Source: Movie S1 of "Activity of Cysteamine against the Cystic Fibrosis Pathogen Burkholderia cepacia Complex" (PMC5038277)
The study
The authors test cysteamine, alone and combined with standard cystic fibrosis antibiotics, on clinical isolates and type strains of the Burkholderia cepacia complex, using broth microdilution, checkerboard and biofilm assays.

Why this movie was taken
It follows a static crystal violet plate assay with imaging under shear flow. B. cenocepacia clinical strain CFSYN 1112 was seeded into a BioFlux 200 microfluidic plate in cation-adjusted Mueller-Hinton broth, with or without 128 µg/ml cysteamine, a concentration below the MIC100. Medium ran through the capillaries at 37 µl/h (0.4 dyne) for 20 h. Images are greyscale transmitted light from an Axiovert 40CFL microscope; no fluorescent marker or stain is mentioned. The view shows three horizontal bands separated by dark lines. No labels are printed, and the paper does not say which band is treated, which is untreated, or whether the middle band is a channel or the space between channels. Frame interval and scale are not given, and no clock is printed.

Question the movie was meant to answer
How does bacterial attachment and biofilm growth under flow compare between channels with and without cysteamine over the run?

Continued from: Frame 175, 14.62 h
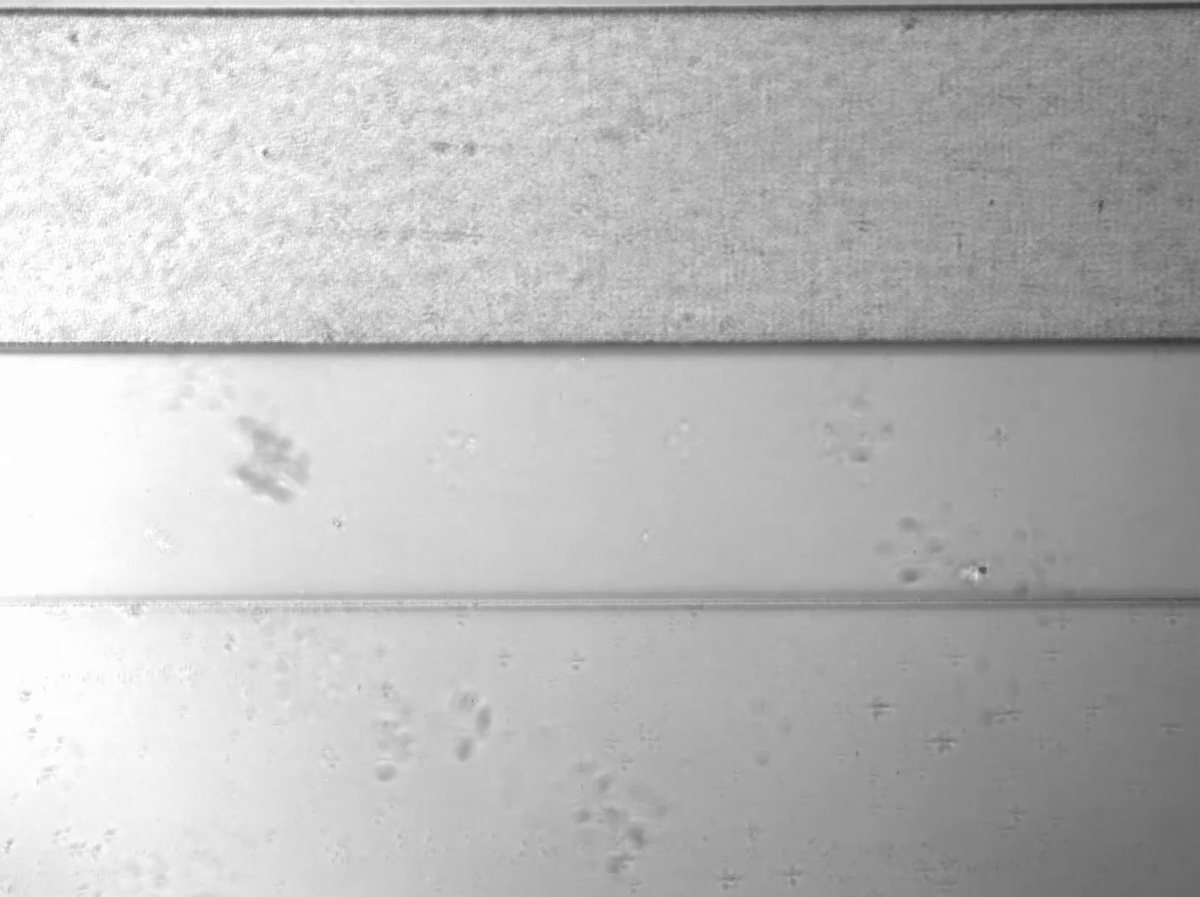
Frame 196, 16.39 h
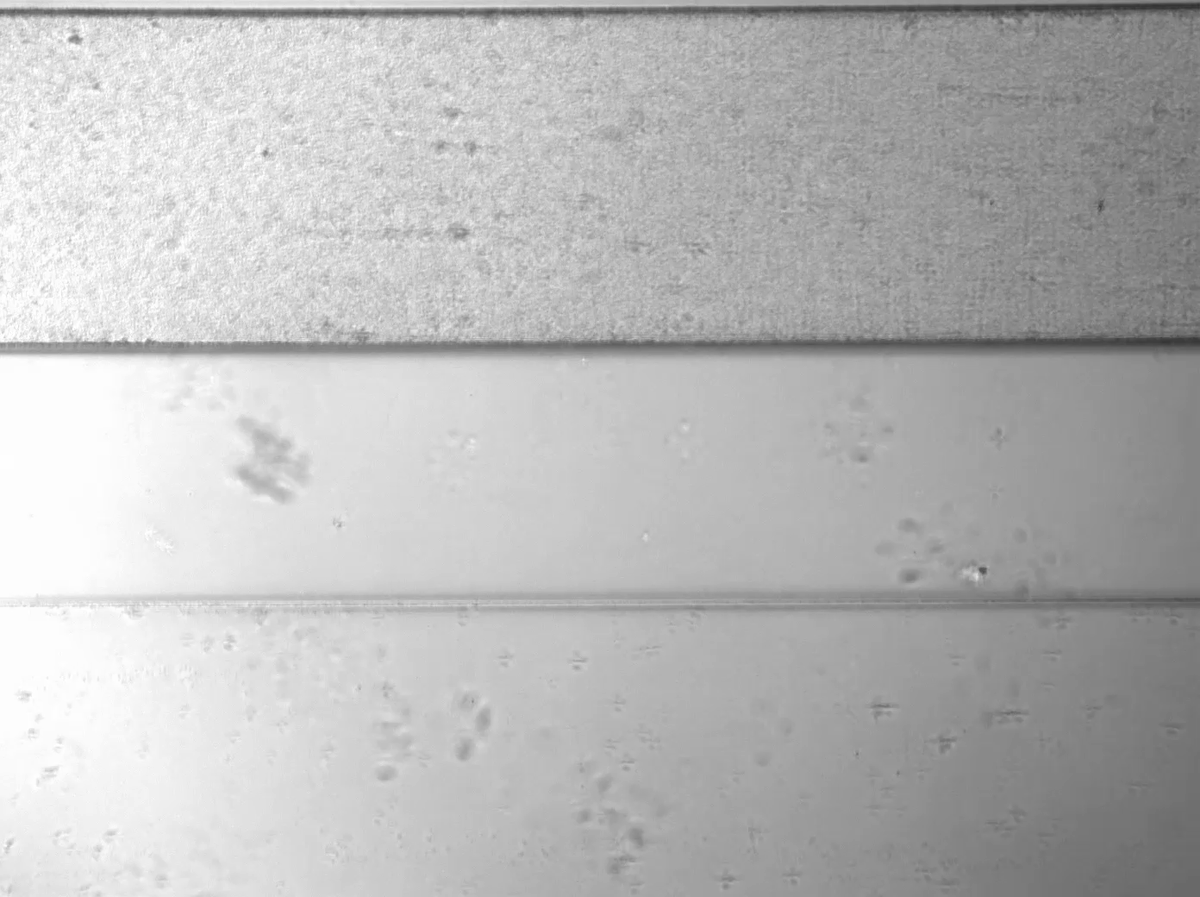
The bacteria in the upper band have largely completed the even carpet and are now adding new dense bodies on or within it. The last broad mottling, toward the brighter end of the field, keeps fading into fine grain, so daughter cells have probably filled most of the low ground between old colonies.

Against this background, a body appears beside an anchored pair between about 15.0 and 15.5 h. Over the following hour, the downstream end of a faint streamwise line darkens into a distinct clump; the line is already beaded, with small bodies at fixed sites. Its gradual growth suggests local division or steady capture of cells moving along the line, rather than one landing. More short streaks emerge elsewhere, while a clump at the lower wall spreads along it. Shear therefore does not simply trim whatever protrudes, as I had suggested; some bodies persist and grow. Whether they rise above the layer is unresolved.

The lower band exchanges specks with the flow but retains more than it loses, mostly as isolated clusters and short streaks. Without any layer after 16 h, accumulation there is strongly slowed rather than stopped, consistent with cysteamine.

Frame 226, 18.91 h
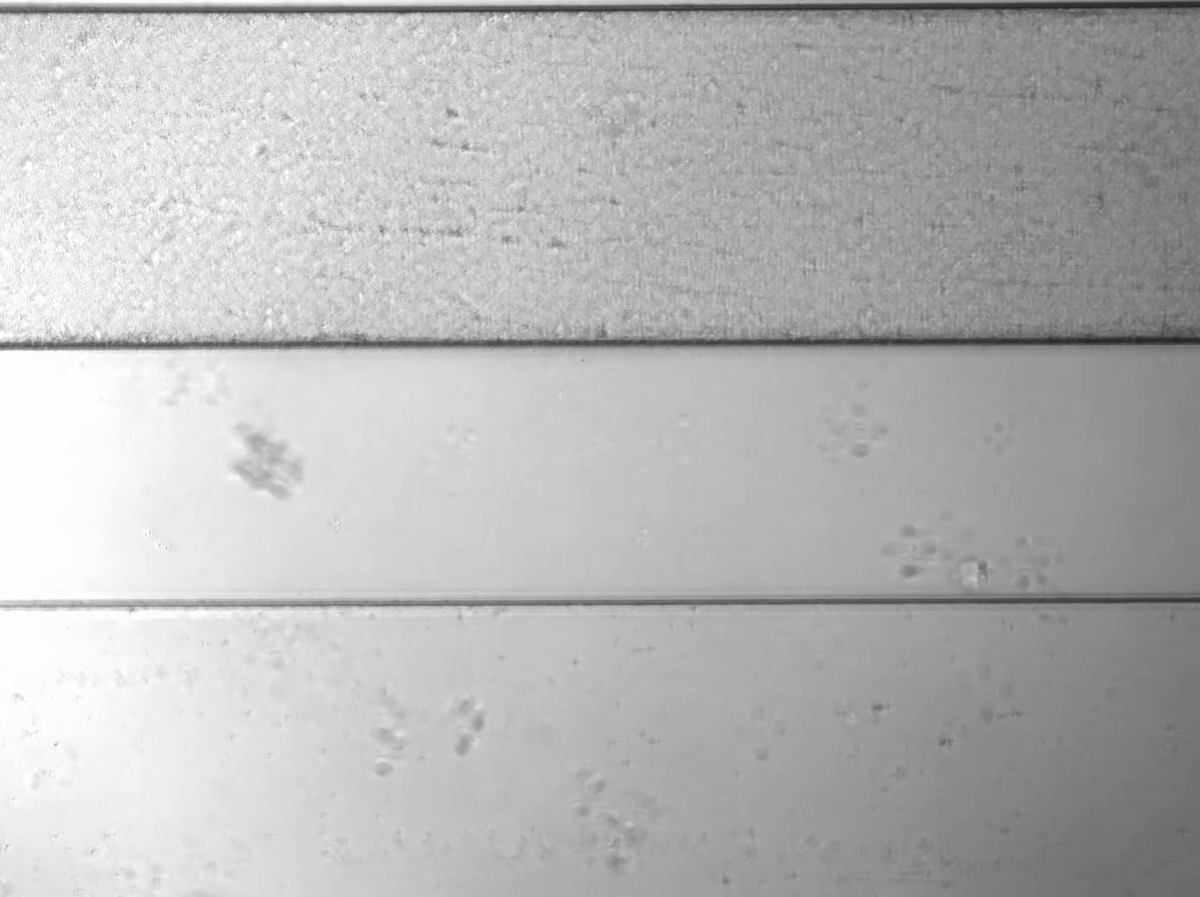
The biofilm bacteria in the upper band are being organised into rows along the flow while the carpet stays confluent. The streamwise line keeps its small bodies at the same sites and they darken further; its end clump stays in place, more distinct by 18 h than at 16.4 h. From about 16.8 h new fine lines appear, several just downstream of that row, and the body beside the anchored pair becomes denser. Fixed positions with gradual darkening point to local division or capture of passing cells at anchored sites; matrix threads aligned by shear could hold them in rows. The pair stays as two bodies with a fine downstream tail until 18.3 h.

Between 18.3 and 18.5 h the focus shifted, sharpening the walls and altering even the fixed marks. The pair's change into a streak, the coarser grain in the carpet and the apparent loss of specks in the lower band coincide with it, so they cannot be read as reorganisation, thickening or detachment. Before the shift, the lower band was still gaining a few specks; in either focus it has no continuous layer, so strong suppression persists to nearly 19 h, consistent with unconfirmed cysteamine treatment.

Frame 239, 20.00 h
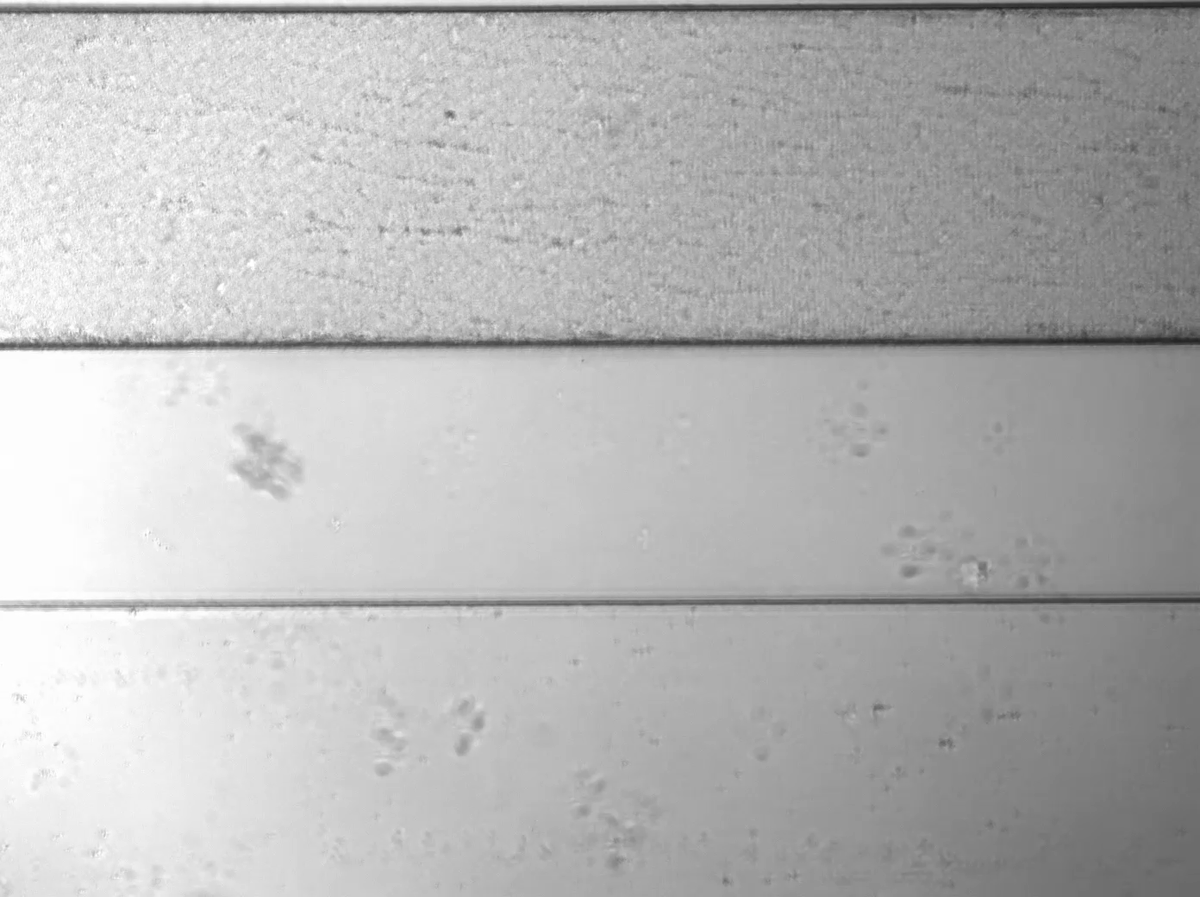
The biofilm bacteria in the upper band are holding a confluent carpet while more of its surface becomes organised into lines along the channel. With focus now steady, this change is better supported than in the last interval: several faint lines lengthen and darken gradually, and new ones appear, most clearly by 19.5 to 20 h. The established row of small bodies stays almost in place, so these structures are anchored. Local division, capture of passing cells and shear alignment of matrix could all contribute; shallow folds in the layer would look similar. Thickness remains unreadable.

The lower band still has only isolated specks and short streaks, with no layer or clear net gain, while the unchanged middle fits a gap between channels. The movie thus ends with strong divergence, as expected if sub-MIC cysteamine kept the lower channel from building biofilm. It cannot separate weaker attachment, slower growth and poorer retention, and one field with unprinted treatments cannot exclude uneven seeding or flow.

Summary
*Burkholderia cenocepacia* builds biofilm under flow by attaching to the wall, dividing in place and holding its daughters in matrix, while shear removes or relocates weakly bound cells. At 0 h all three bands were almost bare. By 2.9 h small clumps dotted the upper band; some enlarged slowly, as expected from division, and others appeared within five minutes, probably as landed aggregates. Microcolonies were widespread by 7.9 h. The gaps between them grew steadily grainier and were nearly closed by 12.9 h. The mottling then evened into a confluent carpet by about 16.4 h, and anchored lines along the channel multiplied from about 17 to 20 h. Some dense clumps crept downstream, loosened or vanished, while others held fixed sites and darkened, so the biofilm kept exchanging material with the flow even when confluent.

The lower band gained specks, small clusters and short streaks slowly until at least 18 h but never formed a layer. The middle band stayed unchanged, as expected for the gap between channels. Transmitted light shows coverage, not thickness, viability or matrix.

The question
The two outer channels diverge strongly. The upper band shows scattered colonisation at 5.38 h, dense microcolonies at 10.42 h and a confluent biofilm at 16.39 and 20.00 h. Newly darkened surface in the lower band was only about 1% at 10.42 h, against about 16% in the upper band, and about 2% near 18 h. If the lower channel received 128 µg/ml cysteamine, which is the likely reading, the drug greatly slowed biofilm accumulation for 20 h without stopping it completely, as fits a dose below the 500 µg/ml median MIC100 reported for three *B. cenocepacia* isolates [PMC4260250]. The movie answers the question partly: the difference is clear, but its cause is not, because treatments are unlabelled and only one field per channel is shown. Unequal seeding or flow remains possible. Nor can it separate weaker attachment from slower growth or poorer retention of daughters.

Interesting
1. The confluent biofilm develops lines along the flow, sparse at 16.39 h and numerous at 20.00 h; one is a row of small bodies that keep the same sites for over five hours. They could be aligned matrix, rows of re-attached cells or shallow folds. I am confident they form, because they increase both before and after the focus shift near 18.4 h, and unsure what they are. Confocal imaging with matrix and DNA stains, at several shear rates, would distinguish these.

2. Compact aggregates arrive, loosen into streamwise patches and sometimes vanish between frames, so they may seed the surface around them. The loosening is fairly certain; the seeding is a guess. Differently labelled aggregates and single cells, imaged at short intervals, would show whose descendants fill the patch.

3. In the lower band most early specks barely enlarge, yet a minority darken into clusters and new ones keep settling. They could be attached cells that mostly fail to grow or keep their daughters, mixed with debris. Attachment and accumulation are separable in this species: mutants lacking the regulator RpoN still attach and form small microcolonies but do not mature [PMC5552954]. The slow gain is fairly certain, its cause is not. Live/dead staining, single-cell tracking and drug washout would test this: resumed growth would indicate reversible inhibition.

